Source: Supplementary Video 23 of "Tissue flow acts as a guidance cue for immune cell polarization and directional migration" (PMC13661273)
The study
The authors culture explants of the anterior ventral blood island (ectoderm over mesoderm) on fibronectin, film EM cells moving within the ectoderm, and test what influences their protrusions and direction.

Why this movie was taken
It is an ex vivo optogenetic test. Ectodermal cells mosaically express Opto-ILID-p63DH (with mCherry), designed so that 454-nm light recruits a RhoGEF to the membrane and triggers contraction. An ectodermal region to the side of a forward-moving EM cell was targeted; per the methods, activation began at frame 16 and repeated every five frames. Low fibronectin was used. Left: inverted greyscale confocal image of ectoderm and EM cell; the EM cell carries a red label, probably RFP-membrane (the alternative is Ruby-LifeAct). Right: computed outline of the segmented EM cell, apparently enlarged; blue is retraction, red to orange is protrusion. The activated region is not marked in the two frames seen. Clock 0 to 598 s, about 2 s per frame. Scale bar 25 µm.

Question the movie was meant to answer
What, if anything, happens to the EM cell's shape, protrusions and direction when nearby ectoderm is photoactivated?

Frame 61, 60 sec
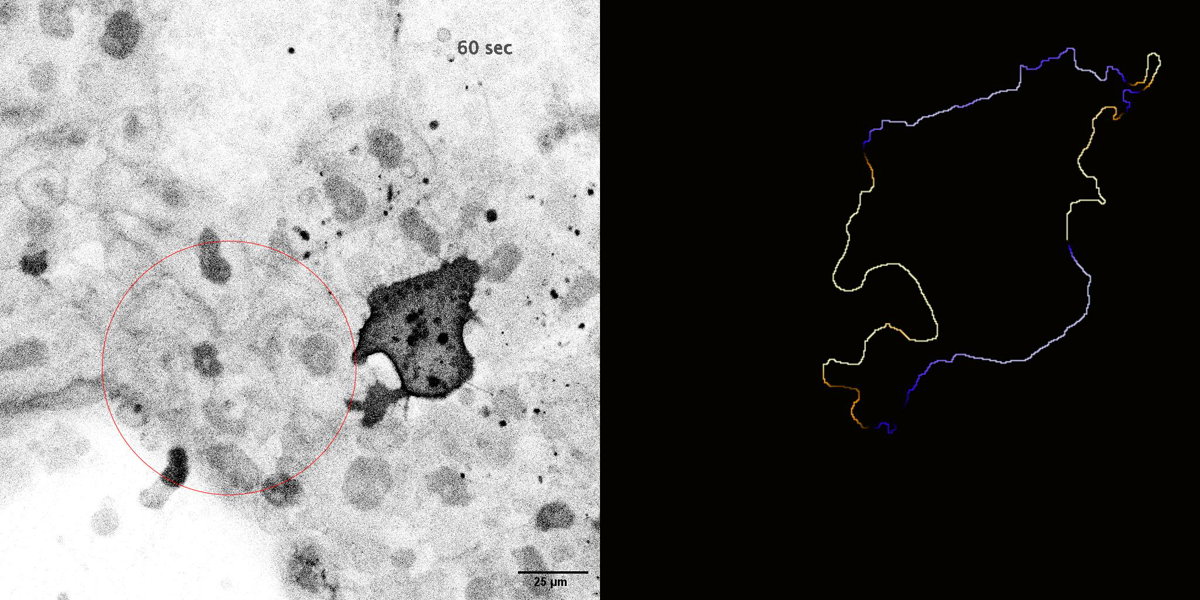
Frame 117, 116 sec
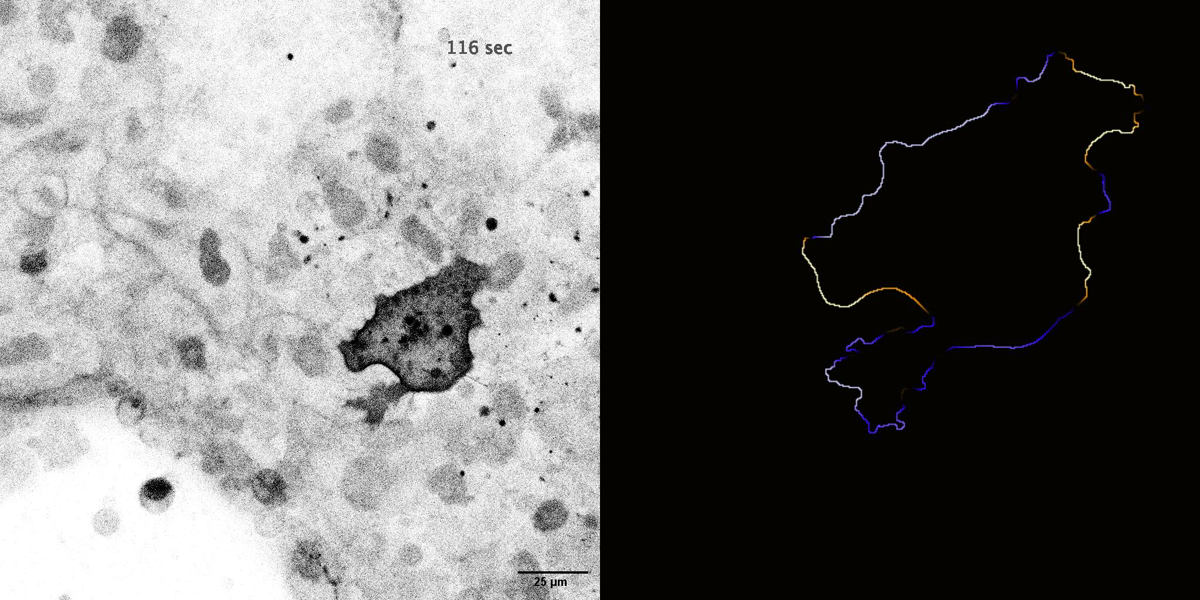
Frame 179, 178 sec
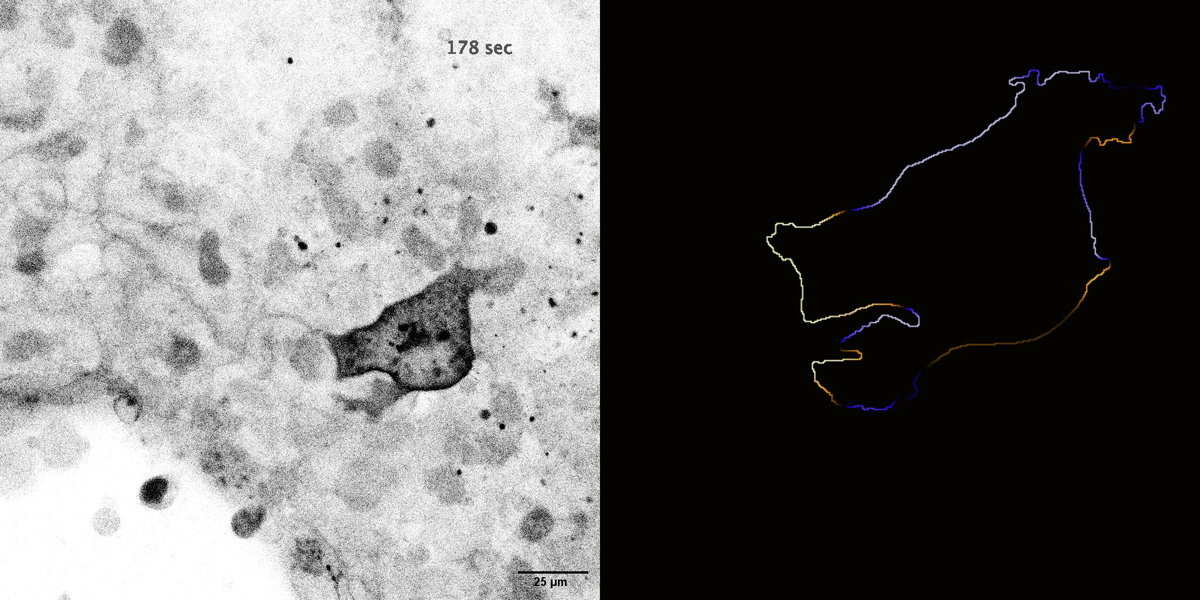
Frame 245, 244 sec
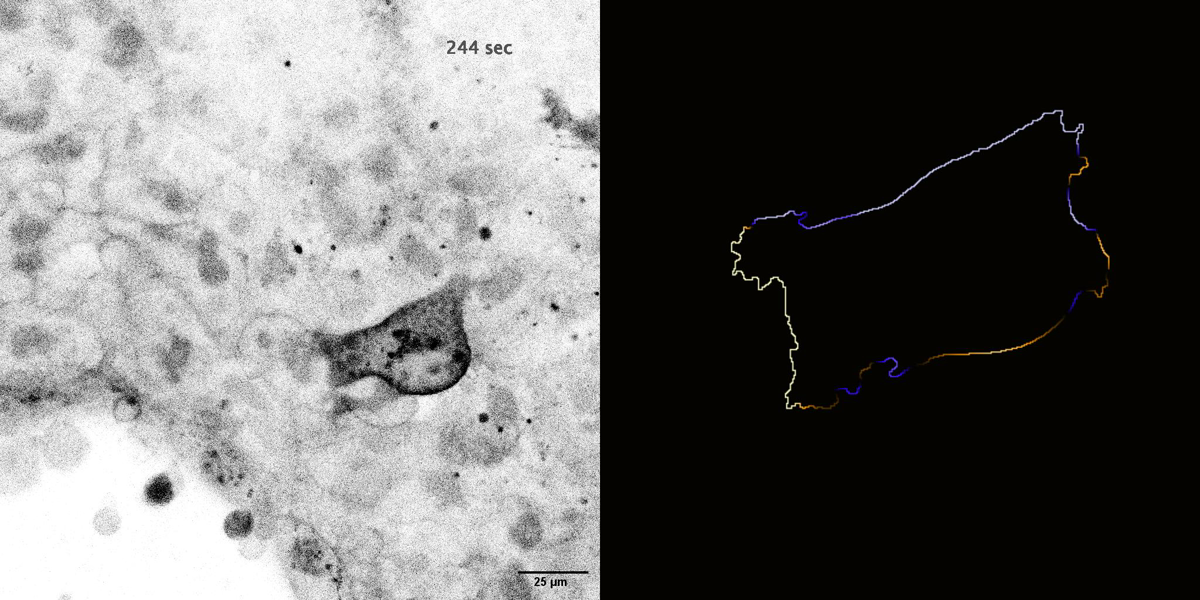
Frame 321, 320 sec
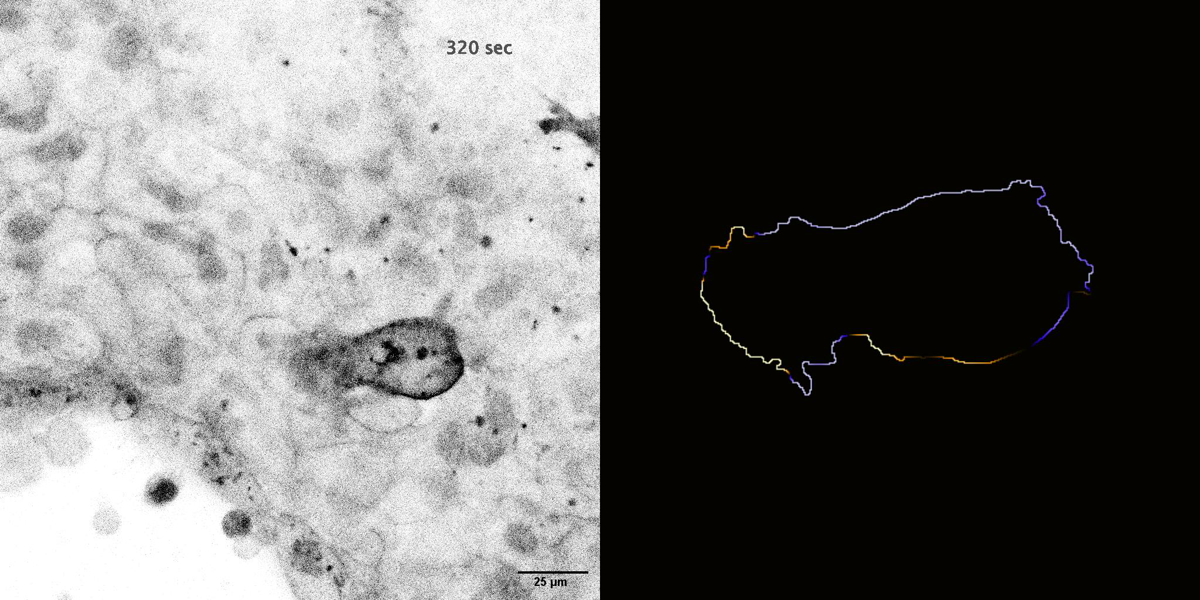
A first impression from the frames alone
Repolarisation outlasts the marked light pulses by minutes: a new front is built first and the old one is dismantled later. In the frames, the activation circle is last drawn at about 75 s. The facing flank advances steadily only from about 80 s, the granules reverse between 116 and 178 s, and the old far corner is a thread only by about 280 s. A brief cue followed by self-sustaining polarity would fit, as would a slow tissue deformation that keeps acting after the light. The latent phase with two coexisting fronts is more informative than a simple immediate turn. It remains possible that pulses continued undrawn, or that the turn was spontaneous.

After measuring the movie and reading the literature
The light pulses probably never stopped; their marker did
In this one film the immune cell grows a new front before dropping its old one, but the light that seems to stop after 75 seconds very probably went on to the end, so the film cannot show a memory of a brief cue.

The first reader saw an embryonic myeloid cell turn slowly toward ectoderm that seemed to be lit only until 75 s, and suggested that a brief cue had started a lasting polarity. The turn is real. The brief cue very probably is not. The deciding tests, a laser log or a pulse-off experiment, were not available.

The red circle is drawn 13 times, on frames 16 to 76. Yet the images change more at frames where a pulse is due, and they go on doing so: 99 of 102 due events after the last circle, 103 of 103 in Video 24 and 97 of 97 in Video 25. Empty medium has no such rhythm, nor does Video 22, which is unlit but taken on another microscope. The Methods say activation was repeated until the end. In Video 26, lit on every frame from frame 2 according to the Methods, the circle is drawn on only three of 13 frames. Drawn circles are therefore not a record of the light. One result limits this: the brightening is strongest inside the circle here, but not in Videos 24 or 25. The rhythm shows a continuing scan event; that it delivered light rests on the Methods.

The cell's sequence is partly as described. The old corner goes on extending slightly until about 197 s, then withdraws at 12-14 um/min, so two fronts coexist. But the facing flank does not wait until 80 s: it has advanced 4.8 um by 77 s, with a short pause and then a faster stretch. It may have been moving before the first pulse; 15 s of baseline cannot tell. Granules drift toward the patch from the start and reverse only vertically. Change of focus or height probably exaggerates the fading of the old corner.

Surrounding tissue converges for most of the flank's advance, but it also does so slightly before activation and again after 450 s, when the flank is slow. Cause is untested.

The order 'new front first, old front later' is seen in 1 of 3 explant movies. In Video 24 the old side recedes early; in Video 25 the old front extends first and the switch is nearly simultaneous. Where it occurs it resembles neutrophil reversal, in which the stimulated rear becomes a front before the old front weakens; there a transient stimulus reversed 6% of cells and a persistent one 47%. Competing neutrophil fronts also commit late.

A by-product: each due pulse may add about 2.7-3 s that the clock does not show (inference).

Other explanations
1. Brief cue followed by self-sustaining polarity. For: circles vanish at 75 s while the turn goes on. Against: 99/102 later due events carry the rhythm, Methods say 'until the end', sister movies agree. 0.03.
2. The rhythm is encoding or an unpowered scan step. For: the brightening is not local to the circle in 2 of 3 movies, and laser power is unseen. Against: absent from blank medium and not seen before frame 16 (2 events only); Methods. 0.05 that no light was delivered.
3. Slow tissue deformation outlasting light. Tissue does converge, but light very probably continues, so it cannot be separated. As sole cause after 75 s: 0.03.
4. Spontaneous turn, or one already under way. For: flank perhaps moving at 0-15 s, convergence already in the pre-pulse window, a second facing pseudopod at frame 1, baseline only 15 s. Against: the paper's angle shift in 18 cells; no light-only ex vivo control was found in the passages read. 0.25 for this cell.
5. Focus or height change exaggerating the loss of the old front. For: thresholded area falls from about 13,400 to 7,200 px, the nucleus appears, the new lamella is dim. Against: the remaining dark corner visibly withdraws. Contributory 0.4; sole cause 0.1.

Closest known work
PMC8595366 (opened at passages), the nearest: optogenetic reversal of HL60 neutrophils; the stimulated rear gains Cdc42 activity almost at once, the old front declines later; a transient 12-pulse stimulus reverses 6%, a persistent one 47%. Same: new front first, old later. Differs: receptor stimulation inside the cell, microchannels, 78 reversing cells, a true pulse-off test.
PMC10150694 (opened at passages): two neutrophil fronts coexist, the loser still advances until late, then commits to retraction. Same: coexisting fronts. Differs: obstacle-split fronts, no tissue flow.
PMC10553818 (abstract only): a lead.
PMC13661273 (source, passages read): same experiment.
Left as new: only that one embryonic cell in moving tissue shows this order, which 2 sister explant movies do not.

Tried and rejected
Flank onset near 80 s: no such break. Early tissue tracking was contaminated by the red circle and redone without circle frames. Locating the later light from the brightening: works here, fails in Videos 24 and 25, so withdrawn as general evidence. Mean brightness at due frames while circles were drawn: uninformative. Same order in Video 24: the old side recedes from about 30 s (rear extent -50 to -40 px by 89 s) while the facing bleb fluctuates. Same order in Video 25: the old front extends away until about 90 s, then retracts while the facing side advances from about 75-100 s; at frame 600 an actin-rich front is again on the side away from the circle (some Video 25 areas are under-segmented, so only extents were used). Video 26: 13 frames, old and new protrusions coexist, no resolution.

